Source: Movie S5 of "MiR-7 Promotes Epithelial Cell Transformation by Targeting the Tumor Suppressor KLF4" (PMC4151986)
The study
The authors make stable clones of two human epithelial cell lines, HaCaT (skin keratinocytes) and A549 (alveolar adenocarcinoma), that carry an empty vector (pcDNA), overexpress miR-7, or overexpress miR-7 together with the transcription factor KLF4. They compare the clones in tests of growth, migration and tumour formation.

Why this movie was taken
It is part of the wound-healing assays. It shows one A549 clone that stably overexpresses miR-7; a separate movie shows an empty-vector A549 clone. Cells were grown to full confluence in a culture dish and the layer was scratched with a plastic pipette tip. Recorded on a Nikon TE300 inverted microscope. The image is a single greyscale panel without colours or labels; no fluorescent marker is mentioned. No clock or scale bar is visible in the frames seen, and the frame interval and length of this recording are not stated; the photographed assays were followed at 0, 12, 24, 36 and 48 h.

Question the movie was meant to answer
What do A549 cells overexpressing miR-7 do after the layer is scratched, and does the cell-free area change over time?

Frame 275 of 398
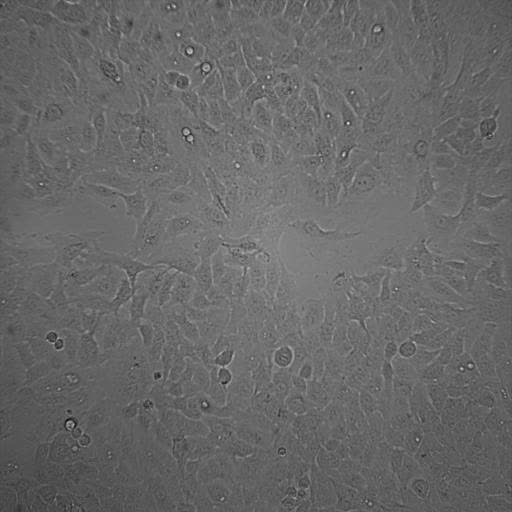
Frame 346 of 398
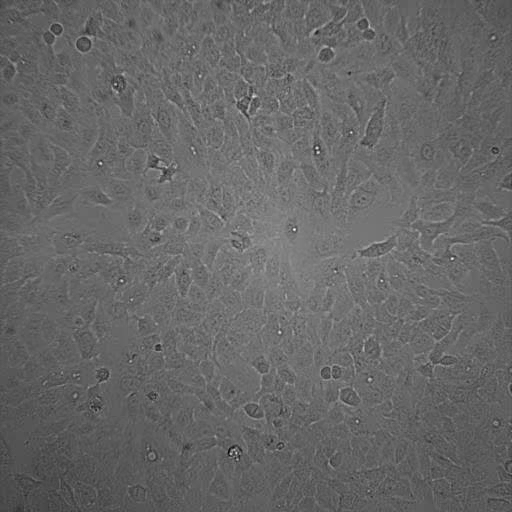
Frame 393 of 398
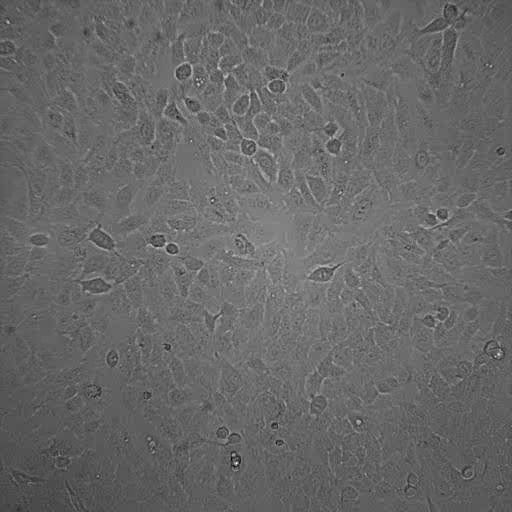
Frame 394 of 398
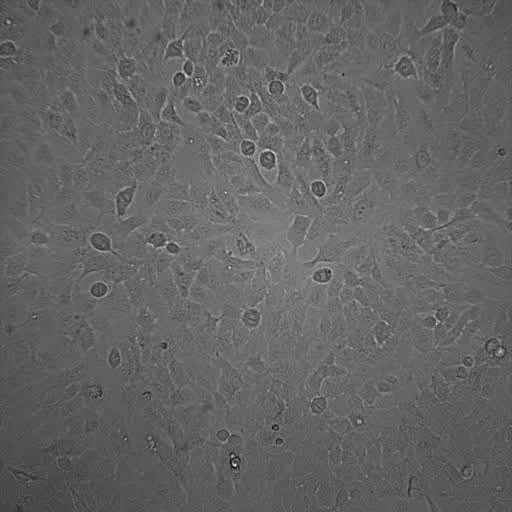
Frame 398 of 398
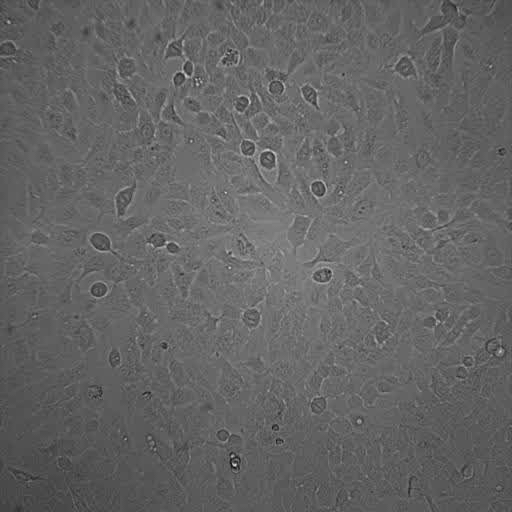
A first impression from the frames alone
Clustered burst of mitoses after the wound has closed. Seen: pairs and rounded cells appear close together in one upper-sheet patch at 363, 375, 386 and 394, with more along the old wound line at 393-394. Just after closure few cells in that patch were round (352). Established: contact and crowding usually lower cycling, while stretch or release from contact can trigger S phase and a later wave of mitosis. Inference: cells that advanced or entered the cycle together after scratching may reach mitosis as a delayed, spatially grouped cohort, or the patch may be related sisters cycling in phase. Nothing here links it to miR-7.

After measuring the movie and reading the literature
Late cell divisions rise, wound closed or open
In one scratch-wound film 19 of 91 counted divisions fall in the last ten of 85 scored pictures, but a control film whose wound stays open shows a similar late rise (18 of 55), and the grouping of the divisions in one patch is not clearly more than chance.

After a scratch, cells near the gap often move first and divide later. The first reader saw divisions bunch in one part of the upper sheet of a miR-7 A549 film after the gap had closed.

First, what could not be tested: cell number per picture, the time between pictures, an unscratched field, more films, and true lineages. One unblinded observer scored one film per clone.

What is seen: the film holds 93 different pictures. In the last ten, cells round up, show metaphase plates and split, several along one line of neighbours. I counted 91 splits in the upper field over 85 pictures; 19 are in the last ten, against 9.6 per ten before, but only against 13 in the ten just before. In the patch, 8 splits compare with 1.7 expected per ten pictures, though the box was drawn after seeing it. An independent automatic count also jumps in the patch.

Is the grouping special? Shuffling times among the observed places gives p 0.14-0.55 for splits alone. The tightest late group has 6 splits; an earlier one, with the gap open, has 5. Adding cells still round at the end brings some windows to 0.024-0.05 and leaves others above 0.1. That addition favours a late burst, and the windows are uncorrected. In the last ten pictures the divisions are no closer than random draws. The scan found 40 of 50 implanted groups. Grouping beyond chance is therefore unproven, not excluded.

Is closure needed? The vector A549 film also rises, 18 of 55 splits in its last ten of 68 scored pictures, with its wound still open. A late rise therefore does not need closure. This does not show that closure adds nothing in the miR-7 film, and the vector film rises more gradually. The closure time itself is uncertain.

Are the cells relatives? Image flow keeps 13 dividing cells apart sixty pictures earlier, but it was not tested on known sisters, and 5 of 13 paths pass within about one cell of an earlier division. Kinship stays open.

My reading is ordinary cycling with a late rise in both films and weak or chance grouping, about 65%. The cause is untested. Nothing links it to miR-7.

The wound figure gives healed area and migrated cells only. Nearest in print, keratinocyte sheets move and then divide after serum returns; density control of the cycle is also known. What remains new is small.

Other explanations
1. Closure or renewed contact triggers the S5 cohort (about 10%). For: late in S5, after most of the gap is gone. Against: similar late rise in S4 with the wound open; five splits within 60 px in U42-48 with the S5 gap open.
2. Scratch-entrained cohort, entering the cycle together and dividing later (about 30% as contributor; overlaps the best explanation). For: both films rise late. Against: S5 already divides at about 1 per image from U8; no unscratched field; interval unknown.
3. Sisters or cousins in phase (about 20%, open). Backward optical flow puts 13 dividing cells at separate positions at U32 (nearest neighbours 20.6-62.6 px), but a smooth flow field may not merge true sisters, and no test on known sister pairs was run. 5 of 13 paths pass within 21 px, about one cell, of an earlier scored division; two of them near the same one (U62 at 178,78). So some may be related; nothing is excluded.
4. Dying round cells (about 5% for the bulk): most scored cells split; a few spiky ones (e.g. 140,163 at U88) are ambiguous; no death marker.
5. Joint release of G2-paused neighbours (about 7%). For: no scored split in the patch in U68-79, then a run along one line. Against: no cycle reporter, density not measured, clustering near chance.
6. Splice or drift (about 1%): against, checks.

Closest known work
PMC6131553 (opened), nearest: serum-restimulated confluent keratinocytes move collectively (peak 8-16 h), then mitoses begin at 25-30 h. Same: sheet movement followed by later divisions, without needing a wound. Differs: starvation and serum, no scratch, no A549. Left as new: only that two A549 scratch films show more divisions near their end; small and of unknown cause.
PMC11947467 (opened): density-dependent cycling in expanding MDCK sheets, and it cites groups of cells temporarily halted in G2 in dense regions (Donker et al., not opened). Differs: reporters, no such late patch.
PMC12571905 (opened): stretch promotes division, crowding extrusion; background only.
PMC12578354 and PMC5581193 (not opened; abstracts): leads on proliferation in scratch assays.
PMC4151986: source, opened.

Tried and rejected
Treating 398 frames as time points (93 images). Automatic linking of dark blobs into events: too many static objects, replaced by scoring by eye. U1-U6 left out: a contrast change inflates the automatic count. Lower sheet not scored, focus poorer. S4 U0-24 not scored. Backward flow is not strong enough to decide kinship. My first draft said six divisions lay within 60 px in U36-42; the scan gives five, in U42-48. It also treated the flow result as evidence against kinship; withdrawn.

